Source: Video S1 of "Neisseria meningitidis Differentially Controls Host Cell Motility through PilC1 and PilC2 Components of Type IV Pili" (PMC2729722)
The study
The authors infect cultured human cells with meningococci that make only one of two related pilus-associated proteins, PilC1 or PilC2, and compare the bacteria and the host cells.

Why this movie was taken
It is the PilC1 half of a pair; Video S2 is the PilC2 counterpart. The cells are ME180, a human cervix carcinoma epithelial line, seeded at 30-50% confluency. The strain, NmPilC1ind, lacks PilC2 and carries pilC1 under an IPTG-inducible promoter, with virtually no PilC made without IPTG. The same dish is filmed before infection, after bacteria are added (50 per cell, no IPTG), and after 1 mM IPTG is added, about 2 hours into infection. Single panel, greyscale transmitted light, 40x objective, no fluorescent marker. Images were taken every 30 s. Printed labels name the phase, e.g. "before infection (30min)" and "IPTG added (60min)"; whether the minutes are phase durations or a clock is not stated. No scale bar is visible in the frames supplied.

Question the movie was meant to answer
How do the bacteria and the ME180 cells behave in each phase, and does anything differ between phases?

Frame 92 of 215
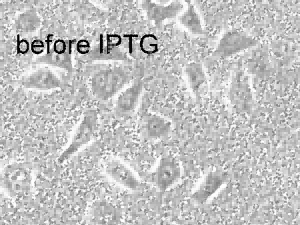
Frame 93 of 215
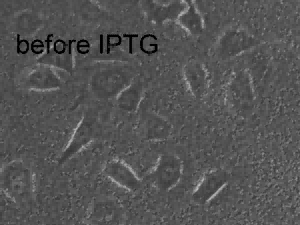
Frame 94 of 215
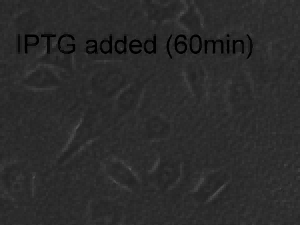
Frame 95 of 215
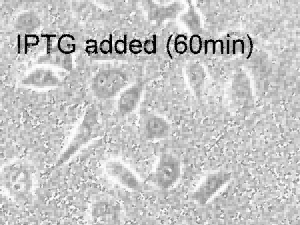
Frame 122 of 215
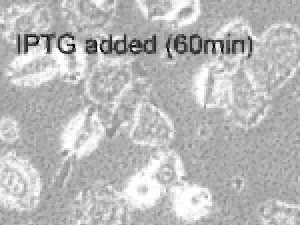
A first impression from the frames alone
An even bacterial layer collapses into coats and clumps within minutes of IPTG. Frames show: the meningococci are still a continuous layer 5 min after IPTG (frame 104). By 8.5 min (frame 111) they form patches and granular coats, and by 11.5 min much of the substrate is clear. Established: a strain with almost no PilC must make and export PilC1 before it can maintain pili. Inference: so short a lag suggests that pilin and the assembly machinery were already present and only a small amount of PilC1 was missing. The near-synchronous collapse suggests a threshold, as if the population condenses once attraction exceeds a critical level. A flow pulse or a delayed effect of handling is the main alternative.

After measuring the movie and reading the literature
Bacterial carpet clumps minutes after pilus switch-on
About six minutes after the missing pilus protein PilC1 is switched on, an even carpet of meningococci gathers within a few minutes into clumps and coats on the human cells, which the paper itself already reports as adhesion and clustering within minutes.

The limits come first. No mock addition, translation block or PilC time course exists for this experiment, and there is one dish per strain. The movie shows when the bacterial layer collapses, not why.

The collapse is real. Before IPTG and for about five minutes after it, meningococci form an even carpet between the ME180 cells. From frame 105 to 109 it breaks into bright patches and granular coats separated by bare plastic. Fine grain is unreliable in this compressed file, so I used coarse brightness. Of 49 tiles that end bare, 1 had changed by 5 min and 47 by 10 min; 41 were half-clear by 10 min. Among unselected tiles, 153 of 190 changed by 10 min, though some of these reflect host-cell movement. Unevenness rises about 2.5-fold between about 4 and 7 min. I could not verify coats on every host cell.

Video S2, the PilC2 strain, shows the same event later: 0 of 45 tiles changed by 10 min and 44 by 20 min. Its onset is 11.5 or 16 min depending on the criterion. Round islands form on open plastic. Onset shows no directional sweep in either dish, and the field shift is at most 0.4 px. A flow pulse at addition is therefore unlikely, but a delayed handling effect is not formally excluded.

The ordinary explanation fits: PilC restores functional pili, and bacteria already packed on the dish pull on each other and on host cells. That the machinery was waiting is reasonable but inferred. Fig S1 shows near-maximal adhesion at a hundredth of this IPTG dose, and rare pili without IPTG, but after one hour. The threshold idea is untested: a population induced together would also contract abruptly, and the wavelength test was inconclusive.

The paper already reports the finding: poor clumping without induction, piliation and adhesion within minutes of IPTG, and clustering into microcolonies 'as previously described'. Fig 3 shows the same dishes before and 20 min after. Figs 2, 4 and S2 concern constitutive strains. Related work shows gonococcal microcolonies forming over hours, attraction strength separating aggregated from planktonic gonococci and synchronised meningococcal dispersal. The cited earlier PilC-induction paper could not be opened.

What remains is a modest detail, the faster response with PilC1 than PilC2, one dish against one. Replicates with matched density, mock addition and a minute-by-minute pilus assay would test it.

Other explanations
1. Flow pulse or mixing at addition, about 0.04. For: imaging is interrupted, and no mock addition exists. Against: only 1 of 49 S1 tiles and 0 of 45 S2 tiles changed by 5 min. Onset time shows no left-right or up-down sweep (linear fit R2 0.02 in S1, 0.07 in S2), and S2 with the same kind of interruption stays even when S1 has collapsed. The stage-shift test cannot see fluid motion.
2. Codec, exposure or focus artefact, about 0.01. For: grain contrast jumps with codec refreshes. Against: coarse brightness changes persist, repeat and agree with the published Fig 3 stills.
3. Delayed temperature or handling effect, or host contraction sweeping bacteria, about 0.05. For: not excluded without a mock dish. Against: islands form on open plastic away from cells in S2 while most cells look bare, and in S1 by frames 108-109, before nearby cells round at about 113-117.
4. True attraction threshold, a sub-hypothesis of the best explanation, about 0.2. For: 46 of 49 S1 tiles change between 5 and 10 min; PMC11813099 links lifestyle to attraction strength. Against: no dose or force measured; S2 onset spans about 7 min (10-90%).

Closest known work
Nearest: PMC2729722 (source; opened in passages). Same dish and event, reported as 'within minutes'. Left as new: only the onset and clearing times and the PilC1/PilC2 lag, one dish each.
Its reference 15, cited for the same clustering on PilC induction: not found by search, not opened, so it may already contain the kinetics.
PMC4565587 (opened, passages): dispersed piliated gonococci form round microcolonies over about 2.5 h and a pilE mutant does not; no inducible switch and much slower.
PMC11813099 (opened, passages): gonococci aggregate or stay planktonic according to pilus attraction, set by pilin variant rather than followed in time.
PMC8445170 (opened, passages): the reverse event, synchronised dispersal about 30 min after lactate, needing PilT and protein synthesis.

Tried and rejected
Fine grain and frame differences: follow codec refreshes. Fixed starting wavelength as a sign of spinodal-like condensation: autocorrelation minimum 31-42 px around S1 collapse, 37 px in S2 at 14 min but 54-71 px at neighbouring times, inconclusive. Directional sweep of onset: none found. Mean-grey 90% clearing at 29 min in S1: inflated by a late step near 28 min. Measurements against my first draft: S2 onset moved from 11.5 to 16 min under a stricter criterion; the lower-field shift reaches 0.4 px, not 0.3; S1 10-90% onset widened from 5.5-7.6 to 5.5-9.0 min; 11 of 190 (S1) and 18 of 190 (S2) unselected tiles showed no sustained change by 30 min.

